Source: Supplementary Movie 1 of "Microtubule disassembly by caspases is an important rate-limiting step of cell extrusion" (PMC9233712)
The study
The authors film the Drosophila pupal notum, a single-layer epithelium on the back of the thorax, to ask how dying cells are expelled from the tissue (cell extrusion) and how adhesion, the cytoskeleton and caspases take part.

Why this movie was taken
It is part of the basic description of extrusion in the notum midline, a region where many cells are eliminated. E-cad-GFP (greyscale, single panel) marks E-cadherin at cell-cell junctions and so outlines the cells at their apical side. The image is a local projection of confocal planes around the junctions. The matching figure used pupae at about 16 h after pupal formation, and measured cells outside any hid-RNAi clones; that this movie has the same genotype is likely but not stated. No drug or light treatment is mentioned. Scale bar 5 µm; 121 frames. The frame interval is not given for this movie (the methods say 1 or 5 min), and the printed clock reads 00:00 in both the first and last frames, so it cannot be relied on.

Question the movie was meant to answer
What happens to junctional E-cadherin and to the cell's apical outline while a cell is extruded?

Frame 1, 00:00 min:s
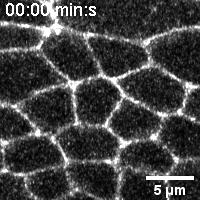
The notum midline is a single-layer epithelium whose cells are held together near their apical surface by adherens junctions. There, E-cadherin on one cell binds E-cadherin on its neighbour and couples, through catenins, to each cell's cortical actomyosin. Adhesion and cortical tension together set the apical outline that E-cad-GFP traces here. In this region many cells activate caspases and are eliminated; in other work, neighbours close over a leaving cell so the barrier stays sealed. The experiment asks whether a cell loses, keeps or redistributes its junctional E-cadherin while its apex shrinks, which bears on whether extrusion works by constriction, by loss of adhesion, or by both.

At the start the sheet is intact: every cell in view shares continuous junctions with its neighbours, with no gap. The central cell, probably the one to follow, still has a broad apex about 5 µm across, bounded by fairly straight sides and about six neighbours, so it shows no clear sign of constriction. E-cadherin is uneven, concentrated at several vertices and weaker and grainier along the junction with the neighbour below. Similar variation occurs between other cells, so it does not yet mark this cell as dying. Caspase activity is not reported by this marker.

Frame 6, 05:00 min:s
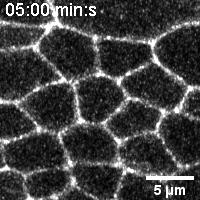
The central cell has not begun to be extruded. Over five minutes it reshapes within the sheet while its apical area stays at roughly 20 µm². Its contact with the neighbour below shortens gradually from about 3 to 2.3 µm, while the one with the upper-right neighbour lengthens by a similar amount, leaving the apex rounder at its base. The neighbour below also narrows and rounds. Net constriction should shrink the whole perimeter, so this looks more like an exchange of contact length between cells, probably driven by fluctuating actomyosin tension on individual junctions.

At the cell's upper-left corner, the dense E-cadherin cluster spreads out as the cells above and to the left extend a short shared contact, too short to resolve clearly at first. E-cadherin still outlines the cell continuously and its graininess varies from minute to minute, so there is no sustained loss of adhesion. Whether this remodelling leads toward extrusion cannot yet be told.

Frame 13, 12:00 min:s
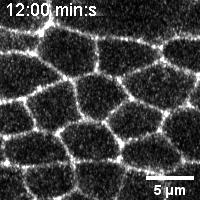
The central cell still shows no sign of extrusion: its apex stays near 21 µm² and E-cadherin continues to outline it. The short contact between the cells above and to its left has not clearly lengthened, so that rearrangement has stalled or remains unresolved.

The main change is in the rounded cell at the upper-right edge, two rows away. Its borders bulge outward until about 10:00, then its visible apex flattens from roughly 7 to 4 µm along one axis within two minutes. Its contact with the small cell beside it shortens, from about 2 to 1.3 µm, and neighbours stretch into the vacated space. A taut, convex outline that collapses this fast fits mitotic rounding ended by cytokinesis, with the furrow and second daughter probably outside the field; apical constriction toward extrusion is the alternative. In E-cadherin movies of this tissue, the apical shrinkage of cytokinesis is easily mistaken for extrusion (PMC10323232).

Its border with the cell below looks broader and grainier at 12:00, yet remains continuous. A single time point, possibly affected by junction tilt, does not establish E-cadherin loss.

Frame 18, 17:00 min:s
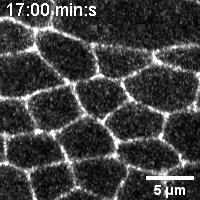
The tissue keeps exchanging junction length without committing any cell clearly to extrusion. The central apex eases from about 21 to 18–19 µm², with a shallow indentation by the cell below, but it was near 20 µm² at the start, so this could be an ordinary fluctuation. E-cadherin still surrounds it.

The formerly rounded cell at the upper-right edge stays flat, its visible apex falling a little further, from about 13 to 10 µm². A second, much larger cell beside it now swells: its visible apex grows by about a fifth and its near border advances by about 0.7 µm, flattening the two cells beneath it. It may be rounding for mitosis, though tissue strain could also push it. The short contact between those two flattened cells collapses almost to a point around 14:00–15:00, with E-cadherin concentrated there, then reopens in the same orientation. The cells thus approach a neighbour exchange and reverse it; shortening packs E-cadherin into less membrane.

One junction shortens more steadily: the central cell's left neighbour loses contact with the lower-left cell beneath it, from about 2.2 to 1.6 µm.

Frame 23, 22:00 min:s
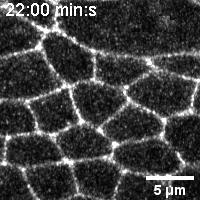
The cell below the central one now reduces its apex, while the central cell recovers. The central apex returns from about 18–19 to 20.5 µm², confirming that its earlier dip was a fluctuation. The cell below falls from roughly 21 to 18 µm², mostly between 18:00 and 20:00, and then holds. Its upper side moves inward while its lower side stays nearly put, and its lower-right neighbour widens beside it. Its own apical actomyosin may be pulling, or it may be squeezed as the cells above shift toward it. E-cadherin remains continuous around it, so extrusion is not established.

The large cell two rows above goes on swelling and its far side comes into view. It presses the cell above-left of the central one down from about 25 to 22 µm², so part of this reshaping probably comes from outside the shrinking cell.

The central cell's contact with its right-hand neighbour shortens from about 2.1 to 1.4 µm, while its contact with the upper-right neighbour lengthens by about 1 µm, trading contact length at nearly constant area. The left neighbour's contact with the cell beneath it stays near 1.6 µm, so its earlier shortening has stalled.

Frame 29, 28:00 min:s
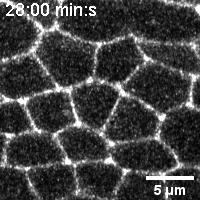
The large cell two rows above the central one leaves its swollen state and probably begins to divide. Until about 25:00 its convex border presses on the two cells beneath it. After 26:00 that border draws back by about 1.5–2 µm and is pulled in to a peak at one point, while the two cells expand, from about 21 to 29 µm² and from 15 to 19–20 µm². Rounding followed within minutes by a local inward pull fits a cytokinetic furrow, which would draw attached neighbours in through their E-cadherin junctions. Pulsed apical contraction is the alternative, but should shrink the outline more evenly. The outline stays continuous, and no clear junction crosses the cell yet.

The short contact that nearly collapsed earlier, on the right of the central cell's upper-right neighbour, lengthens from about 1 to 2.5 µm, making a neighbour exchange there less likely.

The central apex dips only briefly and stays within its usual range, but its contact with the right-hand neighbour keeps shrinking, to about 1 µm or less, with E-cadherin dense there. The cell below stays small, near 17 µm², without clear E-cadherin loss.

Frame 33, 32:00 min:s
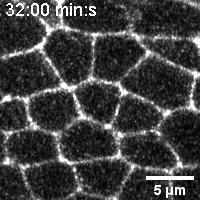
The cell below the central one reverses its constriction, while the central cell shrinks to the low end of its range. The lower cell re-expands from about 17 to 23 µm², mostly after 30:00, so its shrinkage was a fluctuation, not extrusion. The central apex falls from about 20 to 17–18 µm² between 29:00 and 32:00, as low as its earlier dips. Its junction with the lower-right neighbour shortens from about 4.5 to 3.8 µm, as that neighbour also loses area. The central cell may be starting to constrict, or the relaxing lower cell may be pushing into both; a few minutes cannot separate these.

E-cadherin still encloses the central cell. It is weaker along the base, as before, and dense at the lower corners. The short right-hand contact has stalled near 1 µm.

In the large cell above, a faint, broad E-cadherin band now crosses from the point where its border was drawn in. This supports the division reading: the two daughters are probably building a new adherens junction behind the furrow, which is still diffuse or tilted. Its apparent narrowing therefore belongs to cytokinesis, not to a cell preparing to leave.

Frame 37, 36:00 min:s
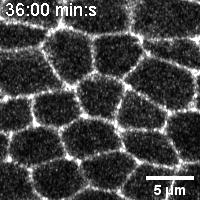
The central cell's shrinkage did not last, so the possible onset of constriction raised at 32:00 now looks like another fluctuation. Its apex recovers from about 17–18 to 19–20 µm² and its base lengthens from about 3 to 3.5 µm, while the cell below stays near 22 µm². E-cadherin remains continuous around the central cell, and its right-hand contact holds near 1 µm.

Just beneath it, the lower cell and the lower-right neighbour lose shared contact, from about 1.5 to 0.9 µm, with dense E-cadherin at both ends. Junctional actomyosin tension is probably pulling those vertices together; this could lead to a neighbour exchange, but others here have stalled or reversed.

The band across the large cell above sharpens into a junction from about 34:00 and joins its outline at a new vertex, so that cell has divided and both daughters stay sealed to their neighbours.

A cell at the upper-left field edge, rounded at 31:00–32:00, flattens to about 2.5 µm across as its far border comes into view. It may also have left mitotic rounding, dividing outside the field, but its ends are cut off, so constriction or stretching cannot be excluded.

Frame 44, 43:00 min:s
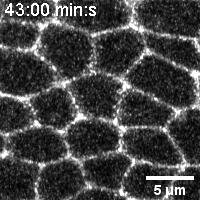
The central cell relaxes rather than constricts: its apex expands from about 19 to 23 µm² by 39:00, dips to about 21 µm² at 41:00–42:00, then returns to 23 µm² at 43:00, the top of its range so far. Its upper-left corner moves out by about 1 µm and its base lengthens. The cell above and to the left also widens, from about 24 to 28 µm², while the cell below changes little, from about 22 to 21 µm². The central cell is therefore not simply taking area from the cell below; its own apical actomyosin may be relaxing, or the surrounding tissue may be stretching it.

The left neighbour stays small but rounds up, its upper side shortening by about 0.8 µm. Its contact with the cell above-left stays very short, and the rearrangement there has not resolved. The lower cell's contact with the lower-right neighbour has stalled near 1 µm. At the upper-left edge, the flattened cell lengthens its end junction from about 1.4 to 2.5 µm, arguing against its constriction.

Junctional E-cadherin is grainier across the field at 43:00, so this is not a loss specific to one cell; outlines remain continuous.

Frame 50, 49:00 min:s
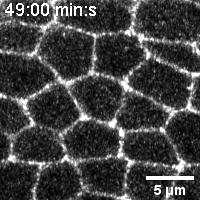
Cells around the central one change apical area again without any of them committing to extrusion. The central cell peaks near 24 µm² at about 46:00 and is back near 22 µm² by 49:00, and its base shortens from about 3.8 to 3.2 µm. The left neighbour expands most, from about 18 to 22 µm², and the cell below rises slightly, from about 21 to 22 µm², while the lower-left cell stays near 22 µm². The left neighbour also gains contact with the lower-left cell. This fits relaxation of apical actomyosin in the left neighbour, although passive pulling would look the same.

The large right-hand cell shortens only modestly, and has fluctuated before.

The cells at the central cell's upper-left corner still meet almost at a point. The lower cell's nearly lost contact with its lower-right neighbour lengthens slightly, to about 1.3 µm, with dense E-cadherin at both ends.

The field-wide graininess at 43:00 largely clears within a minute, so it was probably a focus effect; outlines remain continuous.

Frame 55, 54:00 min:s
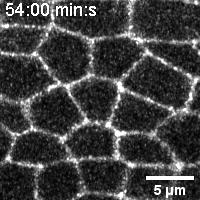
The central cell and the cell below it now reduce their apices together instead of trading area with each other. The central apex falls from about 22 to 19 µm², largely by 50:00, and then stays near that level while the base continues narrowing from about 3.1 to 2.4 µm, making the cell more wedge-shaped. The cell below drops from about 22 to 18 µm². The left and lower-right neighbours gain only about 1 µm² each, so the space is taken up more widely than by these two cells. Apical actomyosin may be tightening in both shrinking cells; compression by expanding neighbours is less well supported, because none of the adjacent cells grows much. Both sizes lie within earlier fluctuations, so extrusion remains unproven.

E-cadherin stays continuous. It becomes denser along the central cell's junction with the lower-right neighbour, arguing against adhesion loss there, while the base remains grainy.

At the central cell's upper-left corner, the left neighbour and the cell above it reopen their contact to over 1 µm around 51:00–52:00, then partly close it. This is another stalled exchange.

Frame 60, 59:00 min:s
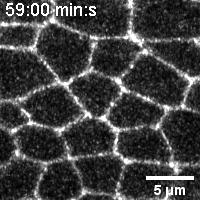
The central cell continues to narrow from its base. This makes an early constriction more plausible than before, though still unproven. The junction with the cell below shortens steadily from about 2.4 to 1.7 µm; it was near 3.8 µm at 43:00, so this is the longest one-way change so far. The apex falls from about 18.5 to roughly 16–17 µm², mostly by 57:00, then holds or recovers slightly. The cell below re-expands to about 20 µm², while the lower-right neighbour shrinks from about 20 to 17 µm². Junctional actomyosin tension is probably drawing the two basal corners together, although pressure from the growing lower cell could contribute.

E-cadherin still encloses the cell and is dense at both lower corners, so apical narrowing proceeds without evident adhesion loss. The lower cell and lower-right neighbour lengthen their shared contact to about 1.8 µm, reversing that approach to an exchange.

The cell above and to the left grows by about 2 µm² and opens a contact of roughly 1.4 µm with the cell beyond its upper-left corner.

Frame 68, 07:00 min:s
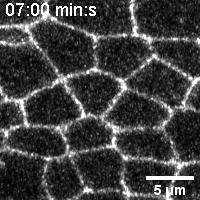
The central cell relaxes again, so the constriction I thought more plausible at 59:00 has not continued. Its apex recovers from roughly 17 to 20 µm², and its base widens slightly, from about 1.7 to 2 µm. The clock has rolled past an hour, so this is about 67 min.

The cell below now constricts instead, from about 20 to 15–16 µm² by 02:00, and stays small. It is at or just below its earlier minimum, and its right-hand contact shortens from about 2.3 to 1.5 µm. The lower-right neighbour grows to about 20 µm², while the lower-left cell elongates at nearly constant area, suggesting the cells are redistributing apical area under actomyosin tension. E-cadherin still encloses the shrinking cell, but its previous constriction reversed.

At the upper-left edge, the small flattened cell also narrows: its end junction shortens from about 2.2 to 1.4 µm, mostly after 04:00, as the cell beside it expands. This could be constriction, but the rest of the cell lies outside the field.

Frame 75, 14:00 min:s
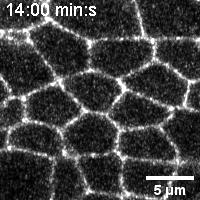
The cell below the central one again abandons its constriction. Its apex re-expands from about 16 to 22 µm², mostly by 12:00, and E-cadherin encloses it throughout. The repeated swing between roughly 16 and 22 µm² fits pulsed contraction and relaxation of apical actomyosin. The lower-right neighbour falls from about 20 to 18 µm², so the two probably exchange area again. The central cell dips to about 17 µm² at 12:00, as the cell below widens, but is back near 20 µm² two minutes later, and its base widens slightly, from about 2 to 2.3 µm, so it has still not started extrusion.

The small flattened cell at the upper-left field edge is now the better candidate. Its end junction had already shortened by 07:00; now its visible apex closes to a sliver about 1 µm across as its two long borders converge, with dense E-cadherin still along them. This strengthens the constriction reading and weakens my earlier argument against it. The field edge may still hide part of the cell, and detachment is not shown. The signal between its borders could be tilted junctions rather than redistributed E-cadherin.

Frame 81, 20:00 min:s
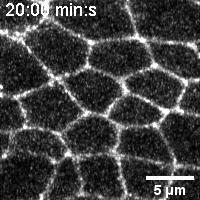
The flattened cell at the upper-left field edge loses its remaining visible apex, the closest this movie has come to showing extrusion. Its two long borders, about 1 µm apart at 14:00, merge after 17:00 into one thick, E-cadherin-rich band, as if the cells on either side have met above it. This fits apical closure with E-cadherin retained at the closing site, but the cell may persist beyond the field edge, and its departure from the layer is not visible.

The lower-right neighbour of the central cell now constricts from about 17.5 to 14 µm², mostly after 17:00, below its earlier sizes. The cell above it also shrinks, from roughly 22.5 to 19 µm². E-cadherin stays dense at their shared vertices, so apical actomyosin could be tightening both, while the left neighbour widens from about 19 to 24 µm².

The central cell relaxes to nearly 22 µm², although its base narrows again to about 2 µm. It is still not being extruded, and the lower-right neighbour's constriction may yet reverse.

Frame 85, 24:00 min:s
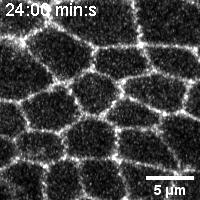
The central cell and its upper neighbour now contract, while the lower-right neighbour's constriction stalls. The central apex stays near 21 µm² until 22:00, then falls to about 17 µm². Its left corner moves inward and its junction with the left neighbour shortens from about 4.2 to 3 µm, while its base remains near 2 µm. The upper neighbour drops from roughly 22 to 17 µm² as the upper-right neighbour re-expands to about 21 µm². Pulsed apical actomyosin probably drives this, but the central cell has reversed from this size before.

The left neighbour and the cell above it extend their shared contact at that corner to about 1.3–1.5 µm, mostly after 22:00. This again favours their exchange, which has stalled before.

The lower-right neighbour dips to about 12 µm² at 22:00, then returns to 13–14 µm². At the upper-left edge, the closed band does not reopen, supporting lasting closure. E-cadherin looks grainier across the field, probably from focus, yet encloses the shrinking cells.

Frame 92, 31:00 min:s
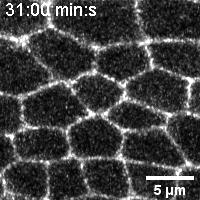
The central cell holds its contraction for seven minutes instead of rebounding as before, so early constriction regains some support. Its apex eases from about 17 to 16 µm², roughly its earlier minimum near 59:00, and its base shortens from about 2 to 1.5 µm, mostly after 28:00, slightly below the previous low. The left neighbour (about 22.5 to 25 µm²) and the right-hand neighbour (about 21.5 to 23 µm²) widen on either side. Sustained apical actomyosin tension could be pulling them in, but their relaxation could equally compress the cell.

E-cadherin stays dense at both lower corners and surrounds the cell. The graininess at 24:00 clears across the field, supporting a focus effect.

The left neighbour keeps about 1.5 µm of contact with the cell above, so that exchange is now better supported. The lower-right neighbour stays small at 13–14 µm², without closing further, and the lower-left cell expands from about 14.5 to 18 µm². The closed band at the upper-left edge does not reopen.

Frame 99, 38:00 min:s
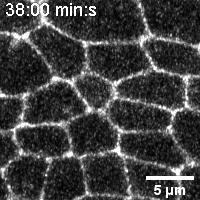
The central cell now constricts past its earlier limits, the strongest evidence yet that extrusion may be starting. Its apex falls from about 16 to 12 µm², mostly between 34:00 and 37:00. Its base stays near 1.5 µm; the loss comes from the right corners moving inward by about 1 µm and from contacts with the cell above-left (about 2.7 to 1.5 µm) and the lower-right neighbour (2.9 to 2.1 µm). The lower-right neighbour abandons its own constriction, returning to about 17 µm², and the cell directly above expands from about 18 to 23 µm², so neighbours fill the space. Apical actomyosin is probably tightening, though their expansion could help compress it.

E-cadherin still encloses the cell and is dense along its left junction. The base and right side look grainier at 38:00, too briefly to establish adhesion loss.

The left neighbour keeps nearly 2 µm of contact with the cell above-left, so that exchange looks stable. The closed band at the upper-left edge stays shut.

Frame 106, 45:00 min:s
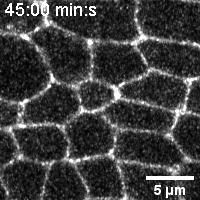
The central cell keeps its constriction and deepens it, so extrusion is now the better reading, although the cell remains in the sheet. Its apex holds near 12–13 µm² until about 42:00, then shrinks to roughly 10 µm² and rounds up. The left junction loses most length, from about 3.4 to 2.4 µm, while the base lengthens from 1.5 to about 2 µm. Perimeter tension is therefore uneven, rather than drawing every side in at once.

The cell above-left expands from about 23 to 28 µm² and extends its contact with the left neighbour to about 2.5 µm, making that exchange secure. Beyond them, the cell at the left field edge swells to a taut, rounded outline by about 44:00, probably rounding for mitosis. The left neighbour, lying against its bulge, shrinks slightly, so not every neighbour is pressing inward; the central cell's own apical actomyosin probably contributes.

E-cadherin still encloses the cell. It packs densely into the shortened right-hand contact but is grainier on the left. The cell's interior also looks brighter than its neighbours', possibly from internalised E-cadherin or tilted membrane, so selective adhesion loss is not established.

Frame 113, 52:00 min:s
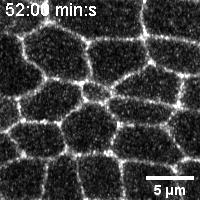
The central cell closes without pausing, and extrusion is now clearly favoured. Its apex falls from about 10 to 5 µm², at close to 1 µm² per minute from 46:00 to 51:00, a rate like its earlier shrinking bouts but with no rebound yet. Its contact with the cell above-left shrinks from about 1.6 to 0.7 µm and its left junction from about 2.5 to 1.7 µm. The base hardly shortens but moves inward by almost 1 µm as the cell below expands from about 22 to 26 µm². Apical actomyosin probably draws the cell shut, though its neighbours' expansion may assist.

The rounded cell at the left edge now divides: after 50:00 its border with the cell above-left turns from convex to deeply indented, as a cytokinetic furrow would pull it, and the cell above-left bulges into the gap, gaining about 4 µm². Part of that cell's growth therefore comes from division rather than from extrusion.

E-cadherin still encloses the central cell, somewhat denser than on surrounding junctions, especially along the base and left side. The packed right-hand contact thins and the upper-right border is the weakest, suggesting local remodelling rather than wholesale loss. The interior stays brighter than its neighbours', but internalised E-cadherin and tilted membrane remain indistinguishable.

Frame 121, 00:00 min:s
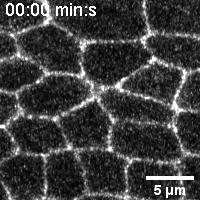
The central cell nearly finishes apical closure, which makes extrusion the strong reading at this last frame, two hours in. Its apex falls from about 5 µm² to a grainy E-cadherin patch under about 1 µm² by 00:00, with no rebound. Its neighbours seal the sheet as it shrinks: the left and lower-right cells each build a new contact of roughly 1.5 µm with the cell above, so the dying cell loses its contacts with the cells above-left and to the right. The lower-right cell grows from about 16 to 21 µm², and the cell below is drawn to a point at the closing site.

The upper border turns hazy around 53:00–55:00, but E-cadherin along it stays level with surrounding junctions while the cell's interior brightens, which fits tilt or internalisation. It persists at the closing site and no gap opens, arguing against wholesale adhesion loss. I have favoured actomyosin constriction, but weakened internal support could look the same here; in this tissue, microtubule disassembly by caspases is reported to promote the start of extrusion (PMC13687027). The body's departure below the sheet is not visible.

At the left edge, a new E-cadherin junction appears across the furrowed cell from about 55:00 and sharpens, so it has divided into two daughters.

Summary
The notum midline is a sheet whose cells share E-cadherin junctions; adhesion and cortical tension set their apical outlines. I give elapsed time because the printed minutes reset after an hour. For about 82 min the central cell fluctuated between roughly 16 and 24 µm² without committing, while its neighbours changed area and often began contact exchanges that stalled or reversed. It then shrank to about 17–18 µm² by 85 min, 12 by 98, 10 by 105 and 5 by 112. By 120 min only an E-cadherin patch under about 1 µm² remained. The left and lower-right neighbours built new contacts with the cell above, and no gap opened. Extrusion is the strong reading, though the cell body's exit is not visible. Two cells nearby divided: the large cell two rows above rounded up, furrowed at 27–28 min and gained a new junction by 34 min; a cell at the left edge rounded from about 100 min, furrowed at 111–112 min and gained one from about 115 min. The small apex at the upper-left edge in the last frame is one of these later daughters, so it gives no sign that the neighbouring cell's closure at 80 min reversed. I attributed many shape changes to actomyosin, which this movie does not label.

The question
The movie answers this partly. The apical outline clearly closes: it fluctuates, shrinks in steps from about 82 min and closes without pausing from about 102 min. Its sides shorten unevenly, and neighbours take over its contacts. E-cadherin surrounds the cell throughout. Its mean signal along the outline, away from vertices, is about 1.0–1.1 times that of surrounding junctions until 82 min and mostly 1.1–1.2 times from 90 to 112 min. The summed signal falls by roughly 40% by 112 min, while the perimeter about halves, so junctional E-cadherin is kept or slightly concentrated rather than lost before constriction. The upper border turns hazy around 113–115 min and the cell's interior brightens, so local remodelling, internalisation or tilt remains possible. Focus and projection affect brightness, neighbours contribute to each junction, and only one cell closed fully in view.

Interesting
1. Shrinking does not by itself commit a cell. The lower-right neighbour reached about 13 µm² at 82 min, then recovered, while the central cell continued past that size. In this tissue, many cells activate effector caspases transiently without being extruded (PMC13687027), so commitment may need stronger or repeated activity. The reversal is clear; the cause is a guess. Test: image a caspase sensor with E-cadherin in many cells, and block caspases.

2. Closure proceeds in steps: falls at about 82–84, 91–97 and from 102 min, separated by pauses but no full recovery, as if each loss were locked in. Contraction might ratchet, or internal support, perhaps microtubules, might fail progressively. In the study's tagged-myosin movie, signal around the leaving cell showed no clear rise while the apex was wide and was strongest after closure, which weakens a simple myosin-driven onset; that is one roughly outlined cell. Test: image myosin and microtubules together, stabilise microtubules, and measure junction recoil after laser cuts.

3. Nearby divisions reshape the same cells that extrusion does. Rounding cells flattened their neighbours, and furrows drew them in by several µm² within minutes, so neighbour growth cannot all be credited to the closing cell. The left-edge division overlaps the last 20 min of closure, and might help it or coincide by chance. The overlap is clear; a link is unsupported. Test: align many extrusions with nearby divisions, then block mitosis.

